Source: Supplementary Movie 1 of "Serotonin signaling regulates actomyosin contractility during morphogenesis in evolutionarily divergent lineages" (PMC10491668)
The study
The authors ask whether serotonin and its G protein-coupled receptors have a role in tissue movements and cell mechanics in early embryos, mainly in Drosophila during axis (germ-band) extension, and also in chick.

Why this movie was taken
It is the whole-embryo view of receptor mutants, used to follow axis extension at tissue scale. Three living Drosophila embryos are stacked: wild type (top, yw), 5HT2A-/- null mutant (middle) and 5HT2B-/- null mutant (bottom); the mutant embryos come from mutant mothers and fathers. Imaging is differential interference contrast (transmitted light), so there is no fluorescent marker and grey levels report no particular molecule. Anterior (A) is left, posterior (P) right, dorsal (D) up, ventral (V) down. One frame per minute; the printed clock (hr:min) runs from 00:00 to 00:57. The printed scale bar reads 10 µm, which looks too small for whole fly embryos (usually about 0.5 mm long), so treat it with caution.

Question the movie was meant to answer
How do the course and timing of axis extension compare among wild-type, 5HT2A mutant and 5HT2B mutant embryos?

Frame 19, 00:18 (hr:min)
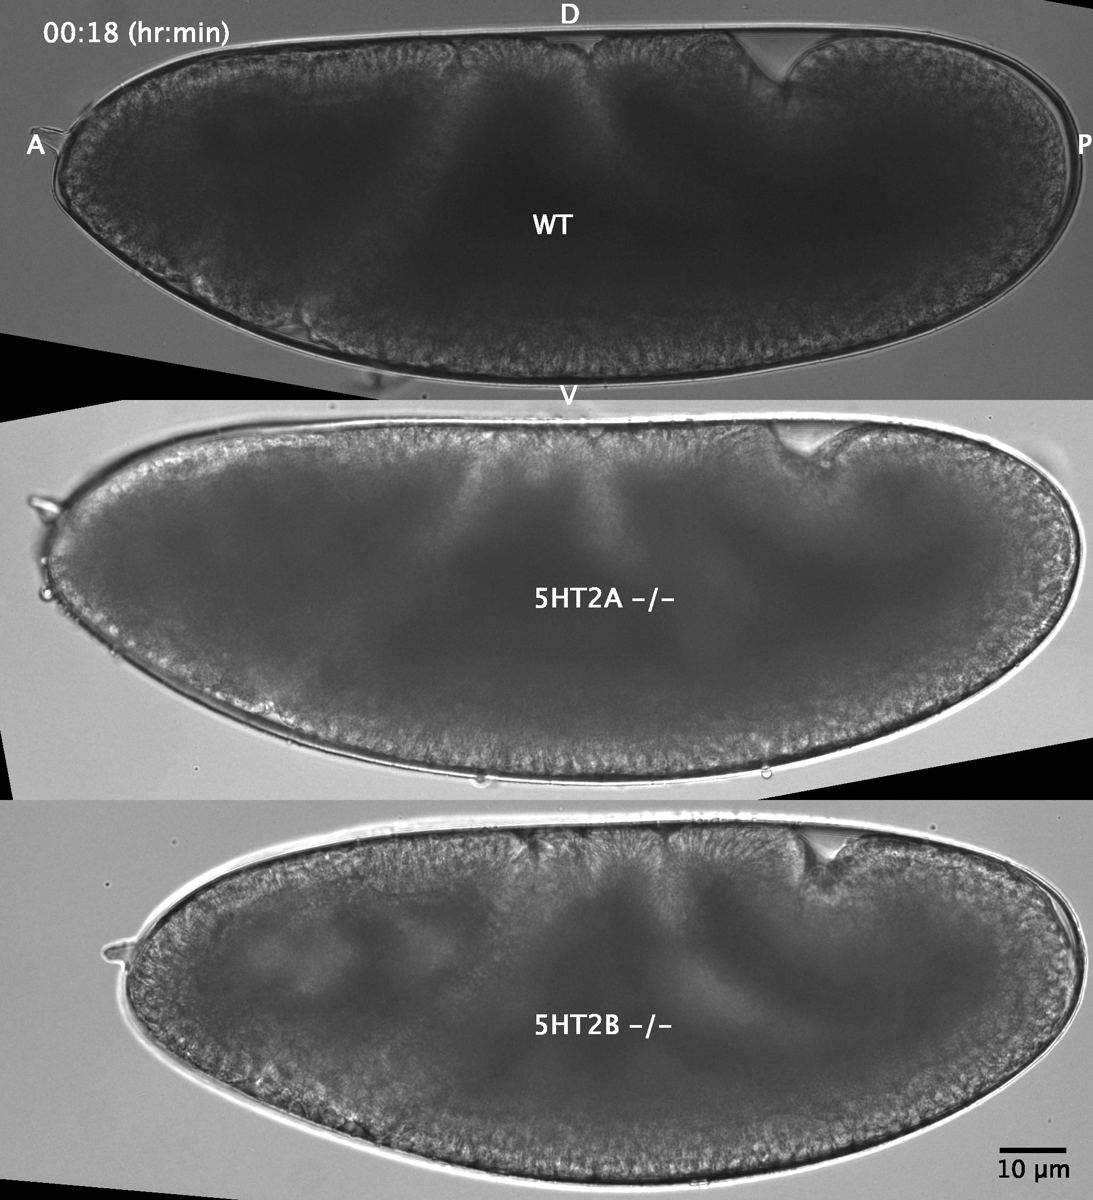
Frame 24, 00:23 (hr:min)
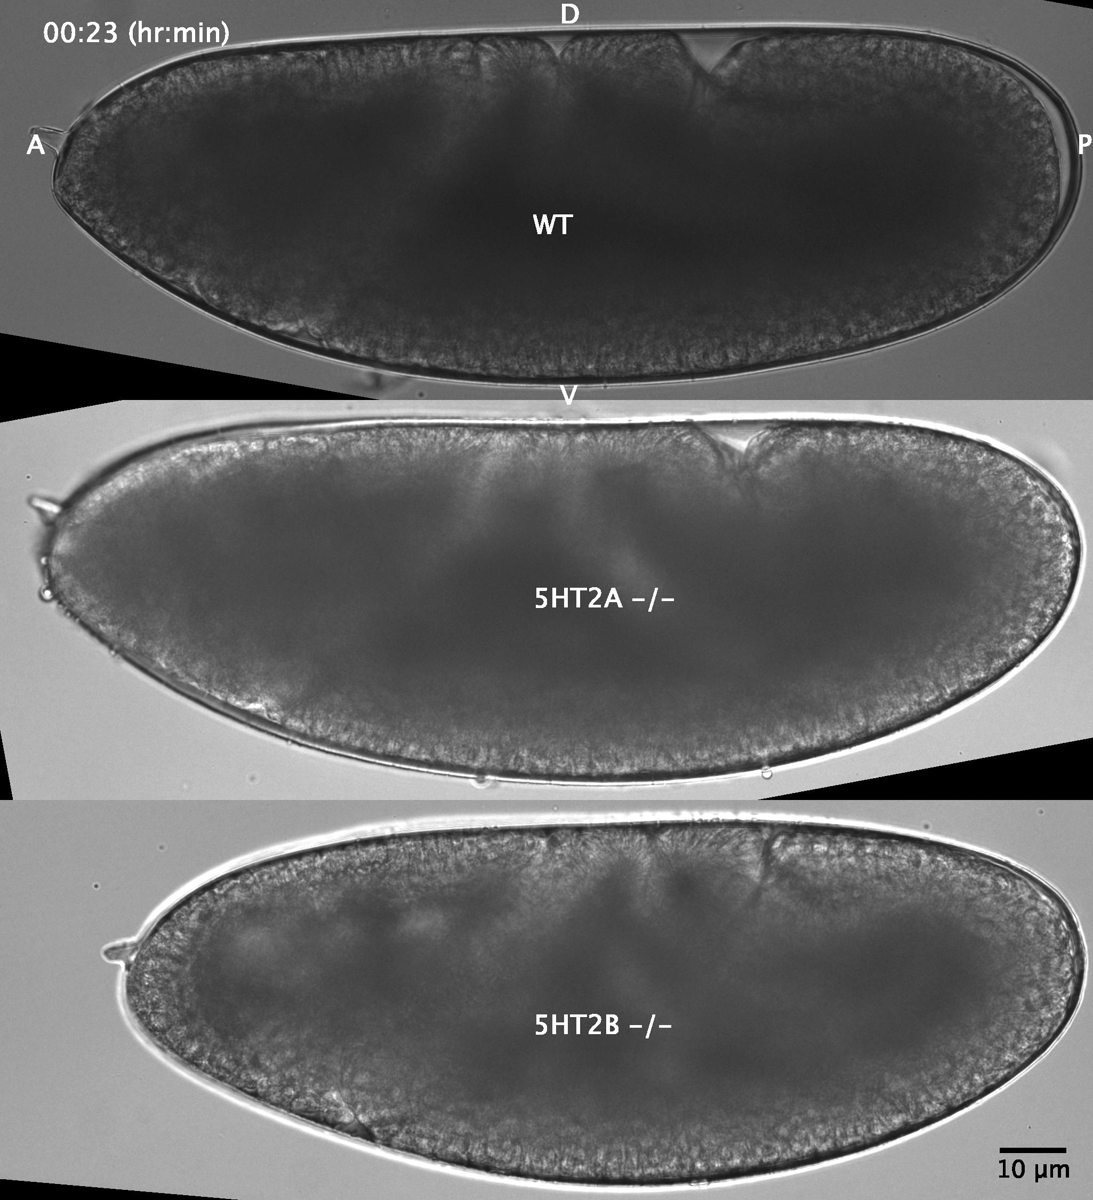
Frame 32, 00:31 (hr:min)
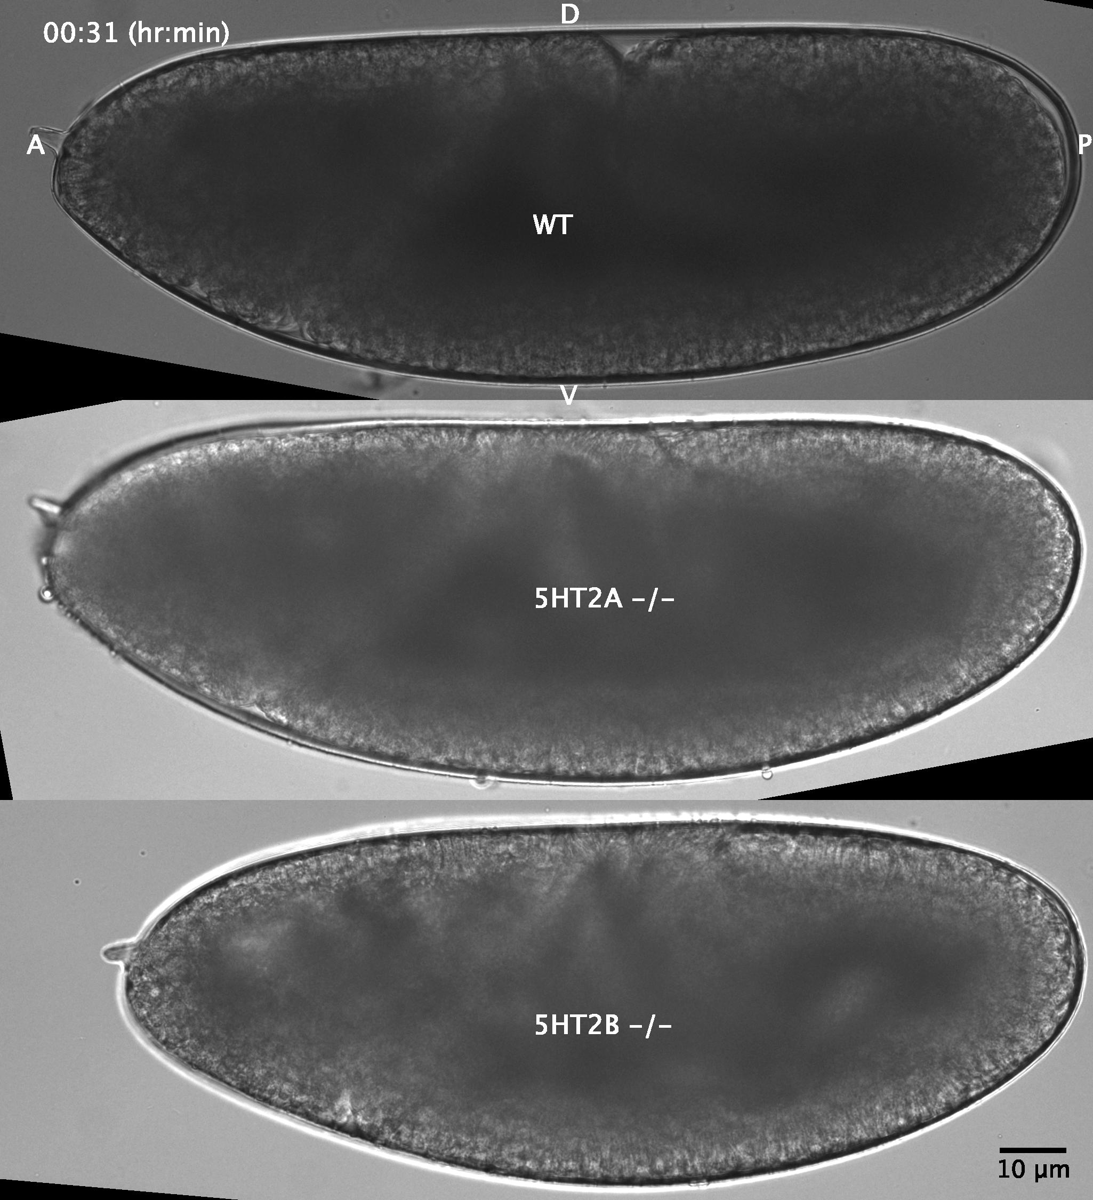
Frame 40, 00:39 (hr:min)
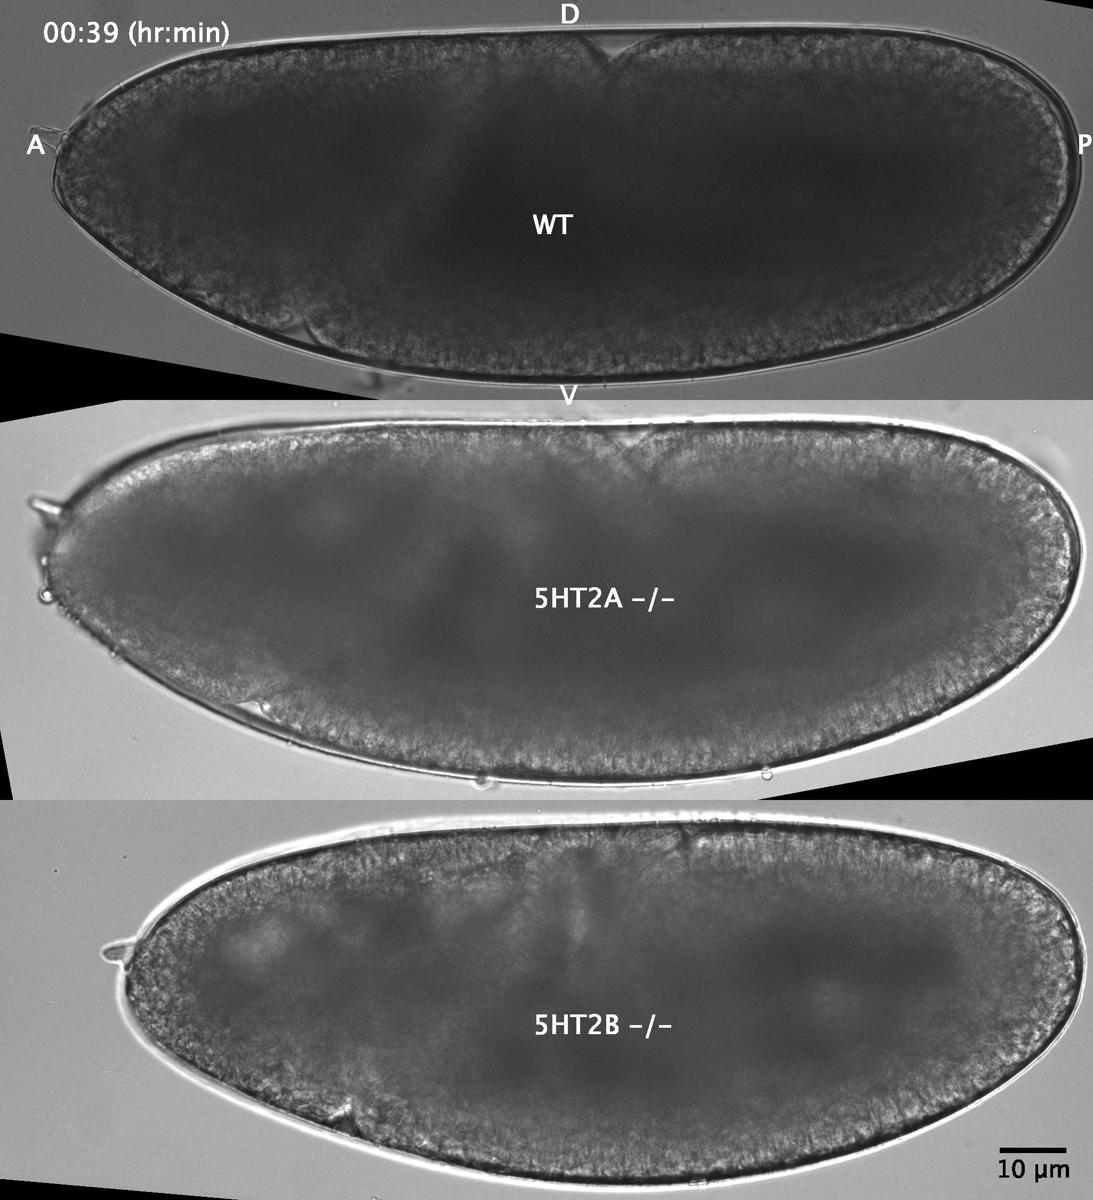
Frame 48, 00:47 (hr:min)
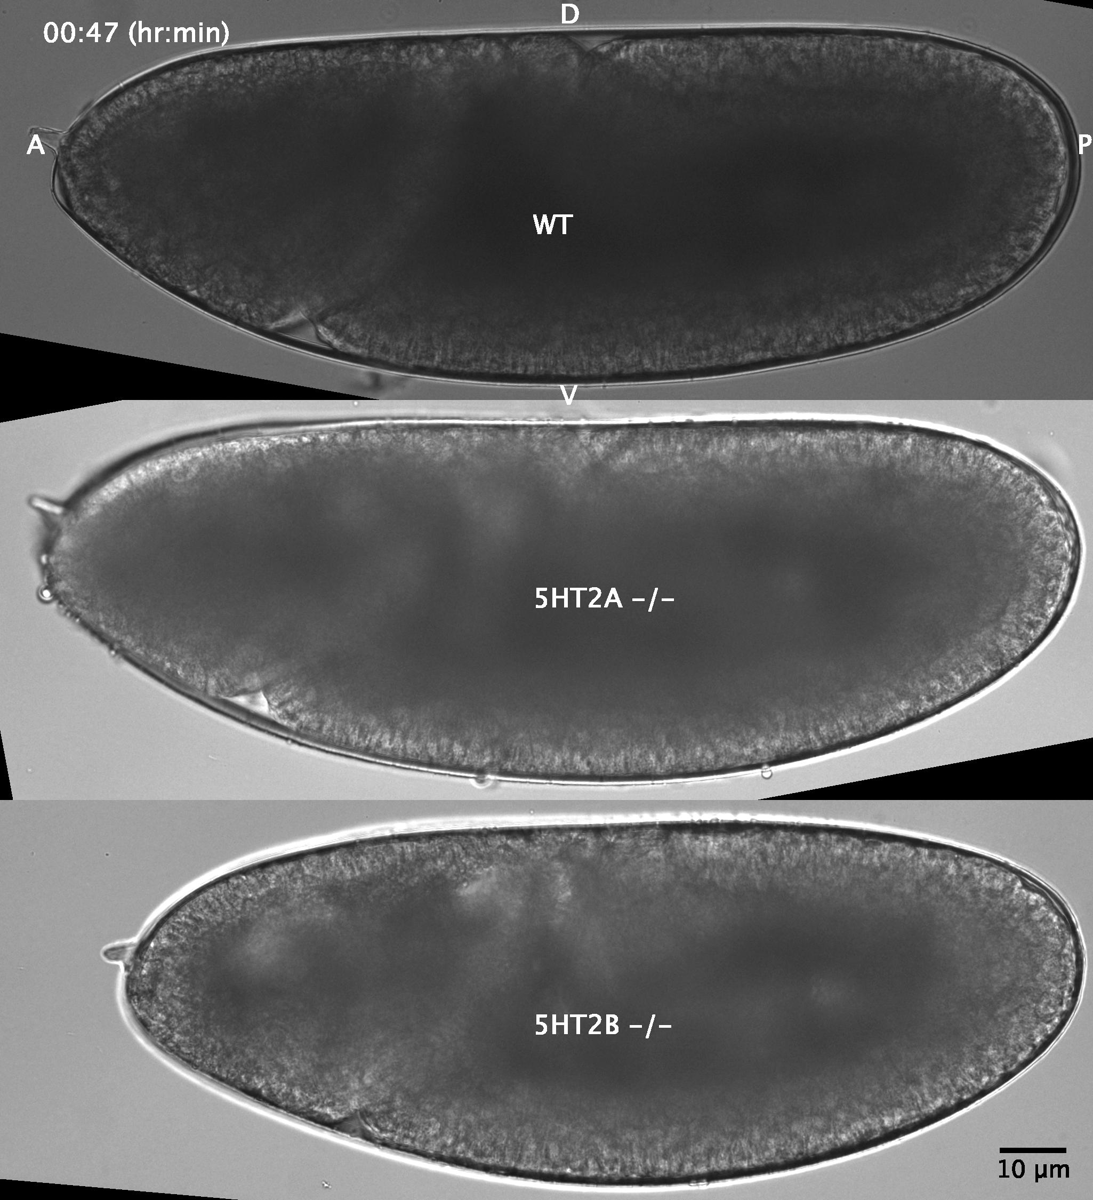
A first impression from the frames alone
Dorsal cells ahead of the 5HT2B-/- slit stay tall and fan-shaped, suggesting late flattening of the future amnioserosa. Seen: in the close-ups the tissue just ahead of the slit keeps long oblique striations, like tall leaning cells, through much of 00:23-00:35 and in places later. The slit there advances slowly while tissue behind keeps arriving. Established: dorsal cells that become amnioserosa normally change from columnar to flat during germ-band extension, making room for the advancing tissue. Inference: if these cells flatten late, they would resist the germ band, locating the 5HT2B-/- lag in the dorsal tissue rather than in intercalation. That would be a different site from the ventrolateral ectoderm the study emphasises. The comparison with wild type is limited by its dark image and possible roll.

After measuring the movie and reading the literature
Fanned dorsal cells also occur in wild type
The fan-shaped cells ahead of the advancing midgut slit in the one 5HT2B mutant fly embryo are real and somewhat more clearly striped there, but the one wild-type embryo shows the same fan to about the same depth, so the movie gives no good evidence that these cells stay tall or hold the tissue back.

The tests that would settle this (membrane marker, fate marker, laser cut) cannot be run on this movie, which has one embryo per genotype.

In the fly embryo the posterior midgut pocket slides forward over the back as the germ band lengthens, squeezing the dorsal tissue ahead. The first reader saw long leaning cells ahead of the slit in the 5HT2B mutant and proposed that they flatten late and resist.

The leaning cells are there. Striations fan out between the posterior dorsal fold and the slit, best at frames 18-29, fading by 31-34. Once brightened, the wild-type embryo shows the same fan at frames 22-31; it is plain in 2 of 3 embryos and weak in 5HT2A-/-.

Are the mutant cells taller for longer? The depth of the striated layer says no, within a coarse proxy. Both embryos start tall (47-57 px wild type, 52-59 px mutant) and by frames 24-41 read 30-39 px in the mutant and 34-36 px in wild type, the difference changing sign over six windows. The mutant was deeper in only 3 or 5 of 9 frames.

One measure goes the other way. Anchored at the surface lip of the slit, mutant striations are better aligned than wild type in 9, 6 and 8 of 9 frames (0.25-0.35 vs 0.18-0.32); anchored at the slit bottom they are not (3-4 of 9). The wild-type slit is an open V and the mutant slit closes, so the two anchors sample different cells. The stripes may be somewhat clearer in the mutant, but clearer is not taller. Brightness alone is not the cause, since the equally bright 5HT2A-/- panel has the weakest fan. That also means delay alone does not predict a clear fan.

What clearly differs is motion. The lip advances at 5.4 px/min against 10.3, and the stretch ahead shortens at 0.029 against 0.054 per minute. Tissue behind arrives at 12-15 px/min while the slit moves at 5-9; wild type shows a similar mismatch once its slit nearly stops. A slow push and a stiff obstacle would look alike here.

The paper reports a delay of almost 15 min in 5HT2B nulls with raised myosin and does not mention amnioserosa or flattening; Supplementary Fig. 1 was not available. Amnioserosa flattening and its help to extension are known.

Verdict: a normal structure read as a mutant defect. Late flattening is unsupported, not excluded; the slow slit is the published delay.

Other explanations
1) Late dorsal flattening resists the germ band (about 8%). For: clearer striations near the lip, slower shortening, and tissue arriving faster than the slit moves. Against: depth proxy shows no consistent excess. Wild type also has tissue arriving at 6-8 px/min while its slit moves at 2.5 px/min or less (frames 34-38), so a mismatch need not mean a barrier.
2) Roll, focal plane or slit shape makes the fan clearer in 5HT2B-/- (about 12%). For: the WT slit stays an open V while the 5HT2B-/- slit closes by frame 26, and the alignment result flips with the anchor point; the WT panel is dark (mean 67 vs 119). Against: 5HT2A-/- is about as bright (115) yet has the weakest fan, so brightness alone is not the reason.
3) The fan is posterior dorsal ectoderm or hindgut, not future amnioserosa (about 5% as the main point). No fate marker, cannot be excluded.

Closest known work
Nearest, opened: PMC10491668: same movie; reports the 5HT2B-/- extension delay, not dorsal cell shape. Left as new: only the slower shortening of the dorsal stretch and slightly clearer striations, in one embryo.
PMC3817131 (opened): initially columnar amnioserosa cells rotate their contents by 90 degrees at gastrulation and flatten; no serotonin mutant.
PMC9574642 (opened): review; Zen makes the amnioserosa squamous, and its cell elongation promotes germ-band extension, which is the idea behind the reader's inference.
PMC4636290 (opened): places dorsal folds in time and notes amnioserosa flattening starts too late to start GBE.
PMC13060839 (opened): GBE model treating the lateral edge with amnioserosa as stress-free; theory, wild type.
PMC11234378 (abstract only): amnioserosa confinement and alignment. Six searches found no paper on late dorsal flattening in 5HT2B mutants.

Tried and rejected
First crop missed the dorsal edge. First depth measure was contaminated by the membrane rim; replaced. First PIV run crashed (its slit speeds come from hand picks and stand), redone in a check. PIV strain at fixed offset gave even lower shortening in 5HT2B-/- (-0.003 to -0.017/min at frames 20-32), which goes with a real slowing, but its window crosses the fold. Trajectories pile up at folds, so no single-cell strain is claimed. An early depth control over a 5HT2B-/- fold read low; fold-free windows read 52-59 px. The stage-shift test did not change at 0-4 min but is weak. My first claim that alignment shows no mutant excess did not survive the lip-anchored windows and was withdrawn.

